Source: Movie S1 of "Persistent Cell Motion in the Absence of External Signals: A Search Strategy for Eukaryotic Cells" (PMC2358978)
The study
The authors place well-separated amoebae on food-free agar, about 1 cell per square cm so that cells cannot sense each other, follow them for about 8 to 10 h, and compare their paths with several models of random motion.

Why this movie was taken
It is an example of the raw recordings and of the tracking. Left panel: phase contrast (10x objective) of a single vegetative Dictyostelium discoideum AX4 cell, with no fluorescent marker and no chemical signal supplied, on 2% agar. Right panel: computer tracking of the same cell; the white outline is the detected cell contour, and the white dots are its centroid positions, which build up as the movie runs. Frames are 10 s apart; the clip lasts 20 min. No scale bar or clock is printed; cells are about 15 µm in diameter. Movies S1 and S2 share the same caption; this file is taken as S1 from the file order.

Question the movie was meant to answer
How does a single amoeba move, and what path does its centroid trace, when there is no external cue?

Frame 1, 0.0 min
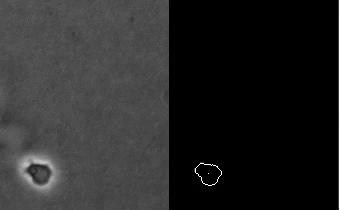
A vegetative Dictyostelium amoeba crawls by pushing actin-filled pseudopods outward at the front, where Arp2/3-driven branching polymerisation deforms the membrane, while myosin II contracts the rear and sides and pulls the body off the substrate. From other work, this machinery is excitable: patches of Ras, PI3K and actin activity arise at the cortex even with no external attractant, so a cell can start and steer pseudopods on its own. In the wild that wandering would help it find bacteria. Here, with no food and neighbours too distant to sense, any direction the cell keeps must come from inside it or from local features of the agar, and the experiment asks whether its centroid path shows such memory.

The cell now looks compact and weakly polarised: it is nearly as broad as it is long, with a few blunt corners and shallow concavities rather than one dominant pseudopod and a tapering tail. The strong phase halo fits a fairly thick, rounded body. A small round compartment near one blunt corner is probably a vacuole, perhaps the contractile vacuole that expels water, though the nucleus cannot be excluded without a marker. With only one centroid position recorded, its direction of travel is still unknown.

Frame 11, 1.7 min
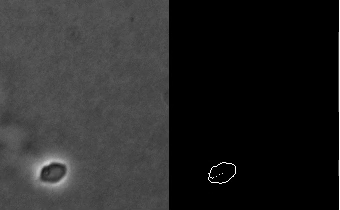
The amoeba has resolved a contest between protrusions and committed to one front. Within about 20 s it pushed out a blunt pseudopod on the side away from the round compartment, while smaller projections formed on its opposite flank. One of these became the far end of a stretched cell and the other a short side spur. While both ends were extended, the centroid barely advanced and its path bent. The spur then shrank back into the body, the far end pulled in, and the cell became a compact oval. The centroid now steps more widely and almost straight toward the winning pseudopod, roughly half a cell diameter from its start.

Actin polymerisation probably sustained the winner, while myosin II contraction and loss of adhesion released the rear. Competition for limited cortical components or membrane tension could explain why the others lost, but this movie cannot distinguish them. The round compartment now lies near the rear, its identity still unresolved.

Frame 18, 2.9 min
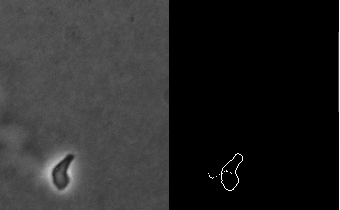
The amoeba has split its front: its commitment lasted well under a minute. From about 2.0 min, a broad lobe swelled from one flank while the leading edge narrowed into an arm, so by 2.4 min two protrusions diverged from a ragged rear. That rear then drew in and smoothed, probably through myosin II contraction and release from the agar, leaving a bent cell stretched between its two fronts. Both ends crept outward, but the arm thinned while the lobe kept most of the body. The centroid path answers by bending over toward the lobe's side, a turn made with no external signal. Cortical excitability could produce such a split. The lobe looks favoured, but the arm has not retracted, so the contest is open.

The round compartment, clear until about 2.5 min, has largely faded. That favours a contractile vacuole emptying over a nucleus, although a shift in focus or cell thickness could also hide it.

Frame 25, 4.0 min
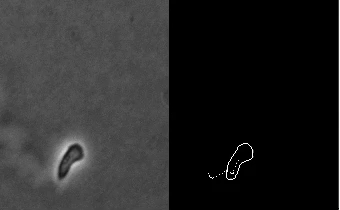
The amoeba has settled the contest in favour of the arm, so my earlier reading that the lobe was favoured was wrong: holding most of the body did not decide the winner. Until about 3.4 min both ends stayed extended. The arm's tip thickened and turned phase-dark, while the lobe stretched further and raised a small side bump, and the centroid hardly moved. By 3.7 min the bump had merged into the flank and the lobe had narrowed into a tail, which then shortened as the former arm filled into a broad, rounded front.

Probably actin assembly held the arm's tip while myosin II contraction squeezed the lobe, driving cytoplasm forward and helping it release from the agar. The centroid path now turns sharply away from the lobe and lengthens its steps toward the arm. Because the arm grew from the earlier leading edge, the cell has partly recovered its previous heading, which hints at front memory, though one event cannot establish it.

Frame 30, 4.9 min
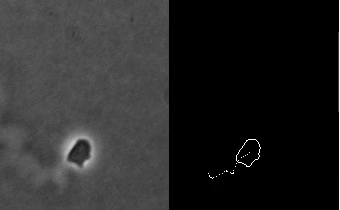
The amoeba has finished clearing its losing end and become a compact cell again, steering by reshaping its front. The tail shortened steadily until only a blunt corner remained, while the tip moved outward much less, so rear retraction supplied much of the centroid's advance. The body darkened as it shortened, probably because myosin II contraction drew cytoplasm into a thicker mass.

From about 4.5 min the leading side became angular, and the formerly concave flank bulged into small projections. One remains as a pointed corner, possibly a new pseudopod, though cortex wrinkling during retraction could look similar. As that flank filled, the centroid path bent toward it, nearly parallel to the straight run before the split. This strengthens the hint of directional memory, but chance could also restore a heading once.

A small round compartment showed again near the rear, then blurred by 4.9 min; a refilling contractile vacuole fits, but focus or thickness changes could too.

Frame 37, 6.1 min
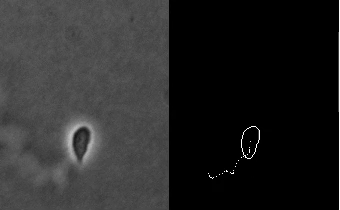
The amoeba has run another contest, this time between opposite ends, and the losing end became its tail. The pointed corner from 4.9 min was a real protrusion: it crept outward into a necked, phase-dark knob until about 5.7 min, while the opposite end advanced steadily and the old rear corner merged into the flank. The stretched cell's centroid barely moved. The knob then stalled and, between 5.9 and 6.1 min, pulled in quickly, leaving a teardrop with a broad front.

Actin assembly probably drove both ends, with myosin II contraction and loss of adhesion freeing the loser abruptly. A dark tip marked the earlier winner but marks the loser here, so thickness does not predict the outcome. The centroid now jumps directly away from the knob, slightly exaggerated because the contour misses the tail's tip. This turn off the recovered heading weakens the hint of directional memory: losing pseudopods, too, can redirect the cell.

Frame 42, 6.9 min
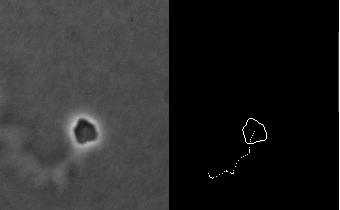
The amoeba has cleared its losing end and is reshaping its front again, now without first stretching between two ends. Until about 6.6 min the tail shortened steadily to a small point, which had rounded off into the body by 6.9 min. The rear moved roughly twice as far as the leading edge advanced, so as in the earlier clearing, retraction supplied much of the centroid's progress. Myosin II contraction and release from the agar probably drove this, and the compact body's darkening fits cytoplasm gathering into a thicker mass.

From about 6.4 min the front turned angular and one flank swelled, so the cell now has a forward corner and a side corner. New actin assembly could raise both, although cortex bunching during retraction could contribute. The centroid path, with fairly even steps, bends gently toward the swelling flank, partly back toward the heading held before the last contest. That is compatible with weak directional memory, but also with a chance side protrusion. Neither corner yet dominates.

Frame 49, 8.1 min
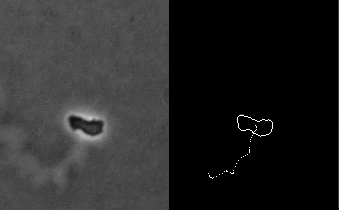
The amoeba has split its front again: the forward and side corners have grown into two opposing lobes, stretching the cell across its former line of travel. By 7.2 min a cleft had formed between them. It deepened until a narrow waist joined the lobes at about 7.7 to 7.9 min, while both ends crept outward and the old rear margin drew in. By 8.1 min the waist had partly refilled and straightened, which favours competing fronts over the start of cell division.

Actin assembly probably drives both ends. The cleft may be cortex left behind between them, or a site of myosin II contraction; this unlabelled movie cannot tell. With the ends pulling apart, the centroid advances little and its path hooks toward the former forward corner, away from the side corner. That interrupts the partial return to the earlier heading. The side lobe is bulkier and the other darker, but neither trait has reliably predicted a winner, and neither end has retracted.

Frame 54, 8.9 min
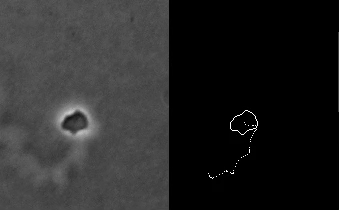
The amoeba has resolved the split by abandoning the bulkier side lobe, and it becomes one compact cell again, which weighs further against division. Until 8.4 min both ends stayed extended, while the darker lobe, the former forward corner, pushed a small projection back toward the cell's old path. The side lobe then tapered and was drawn in within about 20 s, its cytoplasm joining the other end. Myosin II contraction and sudden loss of adhesion probably drove this, since the losing end moved about four times as far as the winning edge advanced.

By 8.6 min a bump had risen on the flank opposite the backward projection. The projection has since shrunk to a nub, whereas the bump has broadened into a rounded corner. New actin assembly could have raised it, though bunched cortex remains possible. The centroid path swings sharply away from the lost lobe, nearly against the original run, then begins bending toward the bump. This further weakens the case for long-lasting directional memory.

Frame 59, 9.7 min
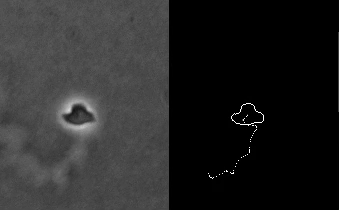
The amoeba is turning again: the flank bump has grown into a real pseudopod, so bunched cortex alone no longer explains it. The backward nub was absorbed by 9.1 min and that side kept drawing in. Meanwhile the cell stretched crosswise, because the end on the side of the lost lobe crept out while the end that won the last contest held its place. The bump barely rose until about 9.4 min, then swelled within 20 s into a rounded dome as the former winner began pulling in to a small corner.

Actin assembly probably expands the dome, with myosin II contraction at the opposite margin pushing cytoplasm into it. Winning one contest thus secured the front for only about a minute. The centroid first slowed, then hooked toward the dome and back toward the lost lobe's side, close to the cell's overall direction since the start. The reversal was therefore brief, which keeps weak directional memory possible, though chance protrusions could do the same. The end on the lost lobe's side remains extended and could still compete.

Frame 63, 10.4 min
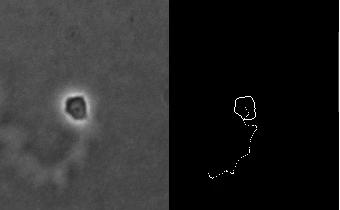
The amoeba has let the dome win and withdrawn both side ends, one after the other. The end that won the previous contest was gone by 9.9 min, within about 10 s, while the end on the lost lobe's side lingered as a pointed tail and rounded into the body by 10.3 min, so it never competed as a front. Actin assembly probably kept the dome growing while myosin II contraction and loss of adhesion freed the sides. Their different timing suggests that the agar contacts let go locally rather than all at once.

Each loss steers the centroid: its path first ran toward the lingering end, then bent away as that end retracted. The cell still moves in the dome's direction but now veers from its overall course, which again limits any directional memory to a loose bias. By 10.4 min the compact cell's front has flattened into two blunt corners, possibly the start of another split. A rounded compartment shows again in the body; whether it is vacuole or nucleus remains unresolved.

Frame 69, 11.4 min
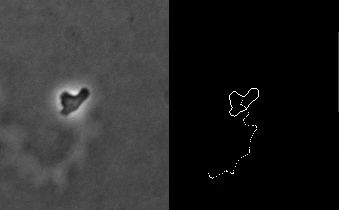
The amoeba has split its front again, confirming that the two blunt corners at 10.4 min were an early fork, and it has also pushed out a third projection from its rear flank. A concavity first appeared between the corners by about 10.8 min. Within the next 10 s one corner lengthened into an arm and the flank extended a knob nearly opposite it, while the neighbouring rear corner drew in. The arm kept creeping outward and its tip became rounded and phase-dark. The knob stalled, then shortened by 11.4 min as the other front corner began to advance.

Actin assembly probably drives all three, with myosin II contraction now recovering the knob. The centroid first drifted toward the knob's flank, away from the arm, then turned forward between the two fronts as the knob withdrew. The arm points nearer the overall course, but it has not won.

The round compartment vanished between 10.6 and 10.8 min while the cell was still compact, yet a faint rounded structure shows in the body again by 11.3 min. A contractile vacuole that empties and refills would fit, but so would one organelle slipping in and out of focus.

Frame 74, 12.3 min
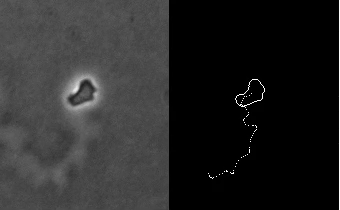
The amoeba has settled the fork in favour of the arm and is turning the other front into its tail. The rear knob was absorbed first, nearly gone by 11.6 min, leaving a V-shaped cell with two live fronts. The second front crept forward only until about 11.8 min, then stalled and drew back, narrowing to a blunt tail by 12.3 min. The arm advanced steadily throughout and widened as the tail emptied, so this contest ended gradually rather than by sudden release.

Actin assembly probably sustained the arm, while myosin II contraction at the loser pushed cytoplasm into it. The centroid did not stall as it did when rivals pulled in opposite directions: both fronts faced forward and the rear margin kept drawing in behind them, so it advanced at a brisk, even pace, swinging round toward the arm. Choosing between forks of an existing front would keep a loose directional bias without any outside signal, though chance remains possible.

By 12.3 min the arm's outer flank carries a small point and a corner, perhaps new pseudopods or merely bunched cortex.

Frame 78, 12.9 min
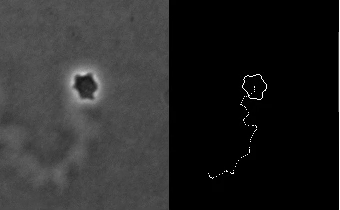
The amoeba has cleared its last tail and lost its single front, becoming compact with short corners all round. The tail had narrowed gradually, but most of what remained pulled in between 12.3 and 12.4 min, so my earlier gradual reading needs qualifying: the final release was quick. Myosin II contraction and local loss of adhesion probably drove it. The body then rounded up and darkened sharply by 12.8 min, within about 20 to 30 s. Its outline area did not fall as it darkened, so thickening is plausible, but flattening in reverse is not proved by the outline.

The arm's rounded front flattened by 12.8 min and was notched between two corners by 12.9 min. The earlier flank point never lengthened into a pseudopod. The new corners could be several weak actin protrusions, or cortex pinned by adhesions and folded as the cell contracts; their lifetimes will tell.

The centroid turned from the arm's side straight ahead, and its steps shortened to almost nothing as the tail's retraction ran out, still roughly along the overall course. With no dominant front, its next direction is open.

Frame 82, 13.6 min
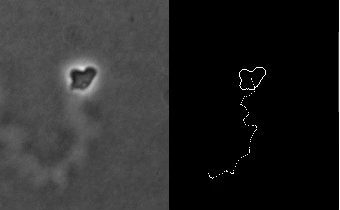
The amoeba has sorted its ring of corners: two at the front persist and grow, while others are lost. The rear corner and the neighbouring side corner flattened by about 13.3 min, fitting weak protrusions or cortex folded around failing adhesions. One front corner lengthened from 13.1 min and swelled into a rounded, phase-dark lobe, so it was a real pseudopod. The other front corner crept outward more slowly, leaving the early notch as a cleft in a forked front; a rear corner beside it still lingers.

Actin assembly probably extends both forks, while myosin II contraction pulls in the rear, which moved farther than the front. The centroid continues roughly on course but bends away from the larger lobe, because the margin behind that lobe is retracting; the turn therefore does not yet identify the winner.

The body has paled, probably by flattening, and a round compartment reappears near the rear. A refilling contractile vacuole fits, though a thinner body could simply reveal it.

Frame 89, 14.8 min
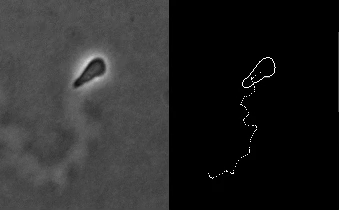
The amoeba has settled its fork in favour of the larger lobe, but the last rival was the rear corner, not the other front. That front corner sank into the flank by about 14.1 min. The rear corner, which looked like a leftover at 13.6 min, instead crept outward and became a dark knob, stretching the cell into a rod about two cell diameters long between opposite ends. Actin assembly may have pushed it out, although a cortex held by adhesion while the flanks contracted could look similar.

By 14.5 min the body had narrowed toward the knob as the winning lobe advanced. The knob then shortened quickly, especially from 14.6 to 14.8 min, leaving a teardrop with a broad, rounded front; myosin II contraction and adhesion loss probably drove cytoplasm forward.

The centroid practically stopped for about 50 s while the opposite ends pulled, slipping back only slightly, then took some of its longest steps toward the lobe once the knob gave way, veering to one side of the overall course but still broadly forward. That fits only a loose bias.

The round compartment faded by 13.9 min, but the cell changed shape at the same time, so emptying is not established.

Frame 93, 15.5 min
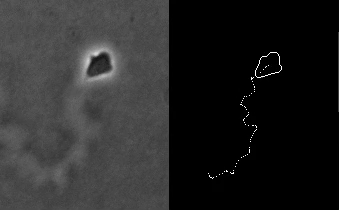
The amoeba has emptied its losing end and again lost its single rounded front. The dark knob drained into the body by 15.0 min, leaving a thin tail that dwindled to a faint thread and was gone by 15.5 min. Myosin II contraction probably drove cytoplasm out faster than the last agar contact let go, so the thread may be a membrane tether; this unlabelled movie cannot show the adhesion itself. The rear moved roughly twice as far as the front, and the body darkened as it compacted.

The dome turned angular at about 15.1 min. By 15.5 min a notch separates a forward lobe from a flank shoulder, with another corner opposite. Actin assembly could raise these corners, but folded cortex is equally plausible until one grows.

The centroid runs straight away from the lost knob, its steps shortening as the tail runs out. A small round compartment near the rear at 15.1 min is hidden by 15.5 min, but the darker, thicker body could mask it.

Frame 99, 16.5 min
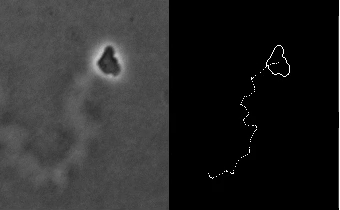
The amoeba has lost its flank shoulder and is stretching between the forward lobe and a new opposite end, across its line of travel. The old rear corner drew in by about 15.8 min, leaving a many-cornered body. The shoulder then sharpened into a dark knob, but its tip hardly moved while the body shifted away, so it was probably cortex held by an agar contact rather than an advancing pseudopod. Between 16.1 and 16.3 min it vanished into the body within about 10 s, consistent with myosin II contraction and sudden adhesion loss.

The forward lobe crept outward throughout and narrowed into a rounded arm, which supports real actin-driven protrusion. Opposite it, small corners merged into a blunt end by 16.5 min, leaving a ragged, slightly concave margin between the two.

The centroid bends away from the shoulder without yet following the arm. The bend began by about 15.8 to 16.0 min, while the knob was still attached, so its release cannot have caused the turn; loss of the rear corner and growth of the opposite end are likelier, and the tracked outline exaggerates the bend by leaving the knob out. Neither end has won. Pale patches inside the body at about 16.0 min do not settle the compartment's identity.

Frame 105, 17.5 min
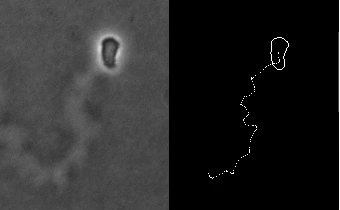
The amoeba has settled this contest in favour of the arm and is turning the opposite end into its tail. Until about 16.8 min both ends crept outward, while the cleft between them deepened and the arm's tip swelled into a rounded, dark lobe. The opposite end then stalled. A leftover corner on the trailing flank flattened by 17.1 min, and the losing end narrowed and drew in, leaving a nearly straight cell with a broad front. About half of that retreat, some 3 µm, came in one 10 s step, gentler than the collapse at 6.1 min but not smooth.

Actin assembly probably kept the arm advancing, while myosin II contraction pushed cytoplasm out of the loser. The centroid barely moved during the standoff, then turned sharply toward the arm, still broadly forward, so a loose directional bias remains possible.

The body paled as the loser emptied, more strongly than after earlier wins at 4.0, 6.1 and 15.0 min but in the same way. This recurring paling may mean that the cell flattens as an end gives way; focus or internal contents could contribute. By 17.5 min the front has a flank corner, which may be a new protrusion or only folded cortex.

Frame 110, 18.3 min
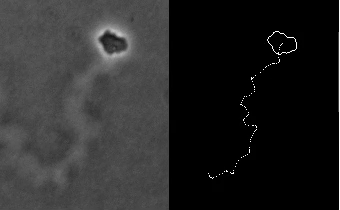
The amoeba has cleared its tail and, in the same minute, begun splitting its front across its line of travel. The losing end narrowed to a point by 17.8 min, shortened steadily, and was absorbed between 18.2 and 18.3 min. The rear moved about three times as far as the leading edge, and the body darkened mainly from 17.8 to 18.0 min, as the last of the tail emptied. That fits myosin II contraction gathering cytoplasm into a thicker mass. The earlier paling was not simply stretching: the cell was still pale at 17.8 min, when already compact, and much longer shapes, as at 14.5 min, were darker.

The flank corner seen at 17.5 min crept outward throughout and rounded into a lobe, so it was probably a real actin-driven pseudopod rather than folded cortex. Opposite it, a ragged corner appeared by 18.2 min, and the front margin between them is now indented. That corner is too new to tell protrusion from bunched cortex.

The centroid ran straight away from the tail, then curved toward the flank lobe, close to the overall course. This again permits a loose bias, but the contest is open.

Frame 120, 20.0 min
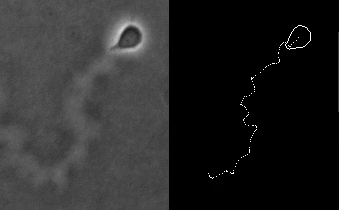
The amoeba has turned its flank lobe into the new front and ended another contest. The ragged corner opposite lengthened until about 18.7 min, supporting real protrusion, then stalled as a thin, dark-tipped finger. By 19.2 min only a nub remained, while the lobe's forward corner had become an arm. The rear corners then drew in, making the cell a smooth rod by 19.5 min and a teardrop with a broad front and thread-like tail by 20.0 min.

Actin assembly probably drove the arm, with myosin II contraction emptying the rear faster than its last agar contact released. The body paled before the tail cleared, as at 17.5 min.

The centroid hooked away from the lost finger, then ran in longer steps toward the arm, close to the overall course. After 20 min, repeated turns still add up to roughly six or seven cell diameters of net travel. Self-generated fronts with a loose directional bias could produce this, but one short path cannot exclude chance.

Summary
This Dictyostelium amoeba moves by repeatedly making, testing and discarding fronts. Actin assembly probably pushes pseudopods outward, while myosin II contraction and loss of adhesion free the losing ends; neither molecule is labelled. The weakly polarised cell chose its first front by 1.7 min, split it by 2.9 min, then settled on an arm and cleared its tail by 4.9 min. Opposing ends competed until one collapsed at 6.1 min. Another split, at 8.1 min, ended by 8.9 min, and a flank dome took over by 10.4 min. A three-way contest followed at 11.4 min, settled by 12.3 min. Further losers withdrew at about 14.8 to 15.5, 17.5 to 18.3 and 19.2 to 20.0 min. A front thus won roughly every two to three minutes. The centroid usually slowed while opposite ends stretched the cell (about 0.7 µm per 10 s) and advanced when one retracted (about 1.8 µm per 10 s); forward-facing forks, as at 11.8 min, did not stall it. The body often paled as a loser emptied, then darkened as the cell compacted. Neither bulk nor a dark tip predicted the winner.

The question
The movie answers this partly. Without a supplied cue, this cell changes front by splitting it or raising new flank pseudopods, and turns when a rival retracts (6.1, 14.8 and 20.0 min). Its centroid traces a bent path of short runs. Taking a cell as 15 µm, it covers about 140 µm at 7 µm/min, for a net 100 µm (six or seven diameters). Headings persist over about 30 s, partly because each shape change lasts that long. Minute-to-minute turns alternate sides 13 times in 17, but the same headings in random order give about 11, so the zigzag is no evidence of memory here. Other work finds left/right alternation among successive split pseudopods, also in vegetative cells, which confine new pseudopods to the front less than starved cells do (PMC7877599). Many long tracks are needed to separate memory from chance.

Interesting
1. The amoeba leaves a pale trail, about two thirds of a cell wide, that matches its path and barely fades (14.8 and 20.0 min); its path did not cross that trail. A second cell from the study (Movie S2) leaves one too. The trail could be secreted material, fluid or deformed agar, and might act as a local cue. I am sure of the trail, but its effect is a guess. Test: let cells meet their own or others' trails, and stain or profile the surface.

2. Detachment seems to steer the cell as well as protrusion: rears often moved two to three times as far as fronts (6.9, 15.5 and 18.3 min), and about four times at 8.6 min. Longer centroid steps go with cell shortening here (correlation about -0.8) and equally in Movie S2. I am moderately sure, since centroid shifts partly follow from shape change, and the turn at 16.0 min began before the held knob let go. Test: image actin, myosin II and adhesion together, and compare myosin II-null cells or agar of different stickiness.

3. A round compartment comes and goes, often near the rear, vanishing from a compact cell between 10.6 and 10.8 min and faintly visible again by 11.3 min. It may be a contractile vacuole, which in other work moves to the rear of migrating cells (PMC9344532), but focus or thickness could explain it, so confidence is low. Test: label vacuole and nucleus, and vary osmolarity.

